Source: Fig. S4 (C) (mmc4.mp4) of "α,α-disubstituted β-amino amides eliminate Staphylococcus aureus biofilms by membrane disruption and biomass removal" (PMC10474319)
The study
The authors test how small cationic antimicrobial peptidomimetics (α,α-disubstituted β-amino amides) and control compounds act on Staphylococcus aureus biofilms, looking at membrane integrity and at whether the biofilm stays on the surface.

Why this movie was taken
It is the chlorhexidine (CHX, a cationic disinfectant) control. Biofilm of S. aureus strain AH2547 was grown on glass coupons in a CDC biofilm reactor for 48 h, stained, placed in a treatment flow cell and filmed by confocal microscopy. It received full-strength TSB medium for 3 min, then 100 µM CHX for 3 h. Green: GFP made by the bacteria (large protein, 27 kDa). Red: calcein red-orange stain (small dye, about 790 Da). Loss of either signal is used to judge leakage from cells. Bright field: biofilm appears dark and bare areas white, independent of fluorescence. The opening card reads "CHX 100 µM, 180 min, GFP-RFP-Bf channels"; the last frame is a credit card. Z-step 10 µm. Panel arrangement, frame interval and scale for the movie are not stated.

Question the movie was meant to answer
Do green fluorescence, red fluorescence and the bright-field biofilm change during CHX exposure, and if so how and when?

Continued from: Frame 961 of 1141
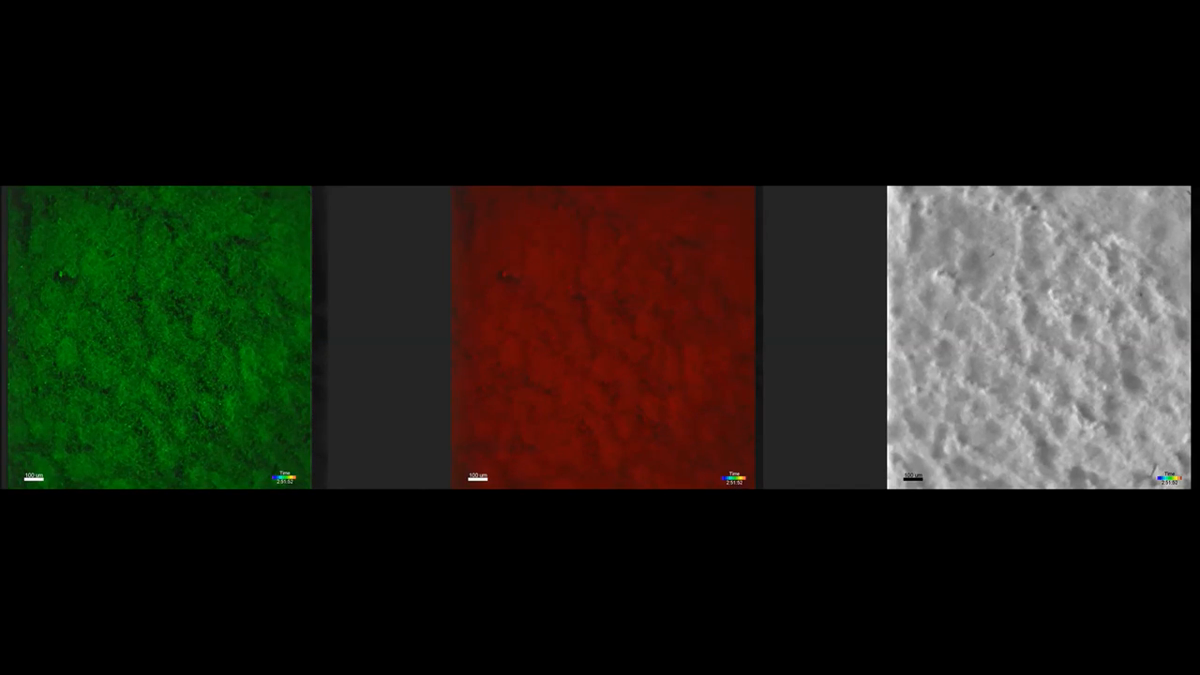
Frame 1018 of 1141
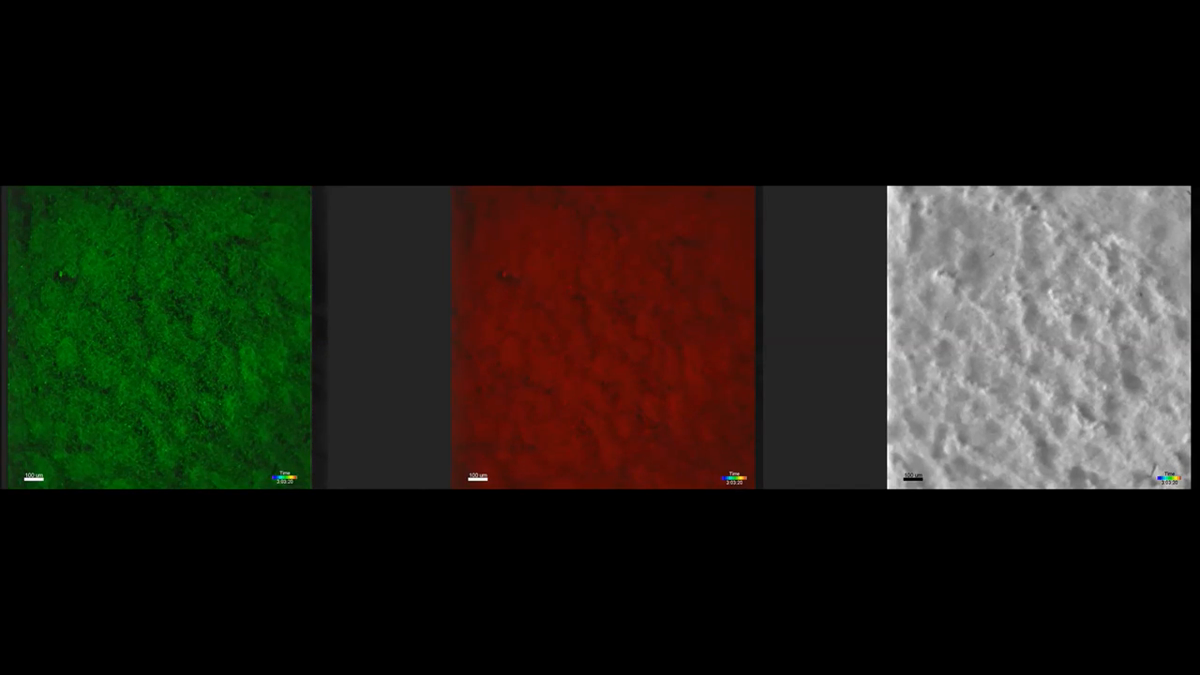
The biofilm does not visibly change in structure between about 172 and 183 min on the clock. Its cells lose a further 3% or so of GFP and about 2% of calcein, the clump in the dark pit keeps both signals, and the speckled GFP pattern no longer spreads. Bright field shows the same attached mounds with no bare glass. If the clock includes the 3 min of medium, this is the end of the planned 3 h in chlorhexidine, so any late collapse during exposure has now been excluded at this scale.

A comparison helps. In other work on oral biofilms, a chlorhexidine mouthrinse, probably at least tenfold more concentrated, emptied a calcein dye from cluster edges inward within minutes without removing biomass. Here calcein shows no such front; only GFP has faded further around the crevices than on the mounds, and over more than an hour. The lower dose, stronger binding, or the thick wall and membrane of *S. aureus* could explain the difference, but these are guesses. The cells may still be injured or dead, since viability is not measured.

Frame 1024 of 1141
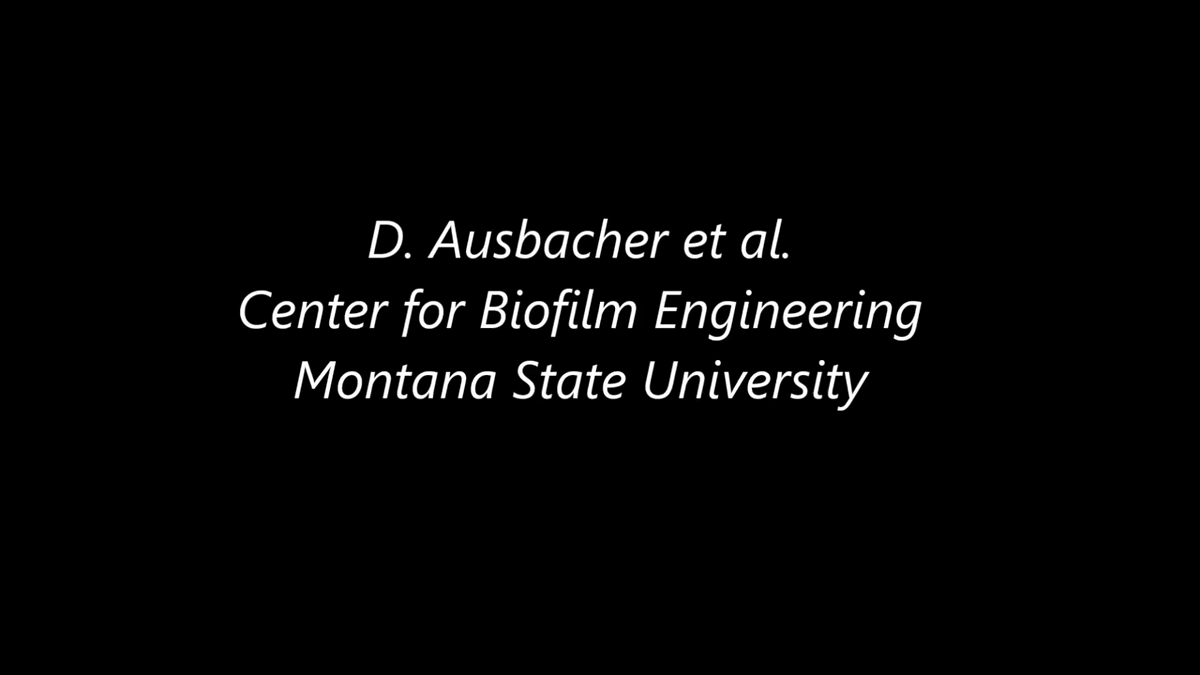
The biofilm ends the recording at about 183 min on the clock still attached, with its cells holding part of both reporters. Its last few images show no further change, and the dark closing frame is the credit card, not loss of signal.

Over roughly 3 h, 100 µM chlorhexidine caused no abrupt release of calcein or GFP and exposed no bare glass, but both signals fell by nearly 40% as displayed. Calcein declined gradually throughout, at about the pace seen in an untreated biofilm filmed the same way. GFP dipped slightly in the first 25 min, held until about an hour, then declined steadily from about 70 min, fastest near 2 h, beginning around the crevices and turning grainy; this exceeds the untreated loss. Mound borders sharpened in bright field from about 20 min. Most cells therefore showed no clear extra loss of the 790 Da dye, the protein signal changed more than simple leakage predicts, and the matrix kept its grip on the surface.

Killing remains untested: chlorhexidine could disable cells through ion leakage or lost membrane potential without emptying them. Plate counts or a potential-sensitive dye would help tell.

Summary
The *S. aureus* biofilm is a glass-attached community of cocci whose membranes should retain calcein and GFP, while its matrix holds the mounds together. At 0 min, cells across nearly the whole field carried both reporters. In the first 25 min calcein fell by about 12% and GFP by about 7%, and from about 20 min mound borders sharpened in bright field, mostly complete by 50 min. GFP then held steady until about an hour.

From about 70 min GFP declined steadily, fastest near 2 h and more slowly after. It began around the crevices, and dark specks spread over the mounds. Calcein declined smoothly throughout, with no specks and no lead at the crevices. By about 183 min displayed GFP was down about 40% and calcein about 37%. The biomass stayed attached. Chlorhexidine therefore did not cause abrupt, wholesale release or visible detachment. Altered GFP, slow leakage and scattered cell loss could each contribute, and cell death was not measured.

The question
Both fluorescent signals decline gradually but remain through the 3 h, while the bright-field biofilm stays in place. The untreated biofilm of the same study gives the scale: by about 146 min its GFP is down 13% and its calcein 28%, against 31% and 32% with chlorhexidine. Calcein loss is thus mostly what imaging and ordinary efflux produce, while the extra GFP loss is associated with the treatment. The two are separate fields, each filmed once, and the untreated one drifts out of focus later, so small differences carry little weight.

Bright field shows sharper relief from frame 221 to about frame 481, which the untreated biofilm lacks, then the same mounds through frames 661, 898 and 1018. No area becomes as bright as the bare glass in the penicillin G movie of this study, where the biofilm peels off at about 2 h. With the peptidomimetic A3, calcein drops by about 20% in the first 18 min, and both signals later fade until the pattern is lost. The movie answers clearly that chlorhexidine causes no abrupt loss or large-scale detachment, and only partly whether cells leaked.

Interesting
1. GFP fades first around crevices and becomes grainy, while calcein does neither (frames 481 to 898). A small dye should leak before a protein, so acidification, denaturation or clumping of GFP in exposed cells may be involved, unless chlorhexidine holds the anionic dye in place. Confidence is high for the pattern, low for the cause. A pH-insensitive fluorescent protein, and assays for GFP and dye in the outflow, would test it.

2. Mound borders sharpen from about 20 min without moving, as both reporters dip slightly. The matrix may compact, or cells may become denser, as chlorhexidine binds. A similar sharpening occurs with A3 but not in medium alone, so a link to the cationic drugs is plausible. Confidence is moderate for the link, low for the mechanism, since focus could contribute. Thickness measurements with fiducial beads and a matrix stain would help.

3. An exposed clump in a pit keeps GFP and a calcein spot to the end, although both dim and the layer around it loses much of its GFP. Easy drug access may not guarantee emptying, or injured cells may trap their contents. In other work 100 µM chlorhexidine damaged walls and membranes of free-floating *S. aureus* within a minute, yet lowered viability only slightly over 4 h [PMC7764955]. Confidence is moderate that signal persists, low about why. Local propidium iodide and membrane-potential imaging, with viable counts from matched biofilms, would distinguish these.

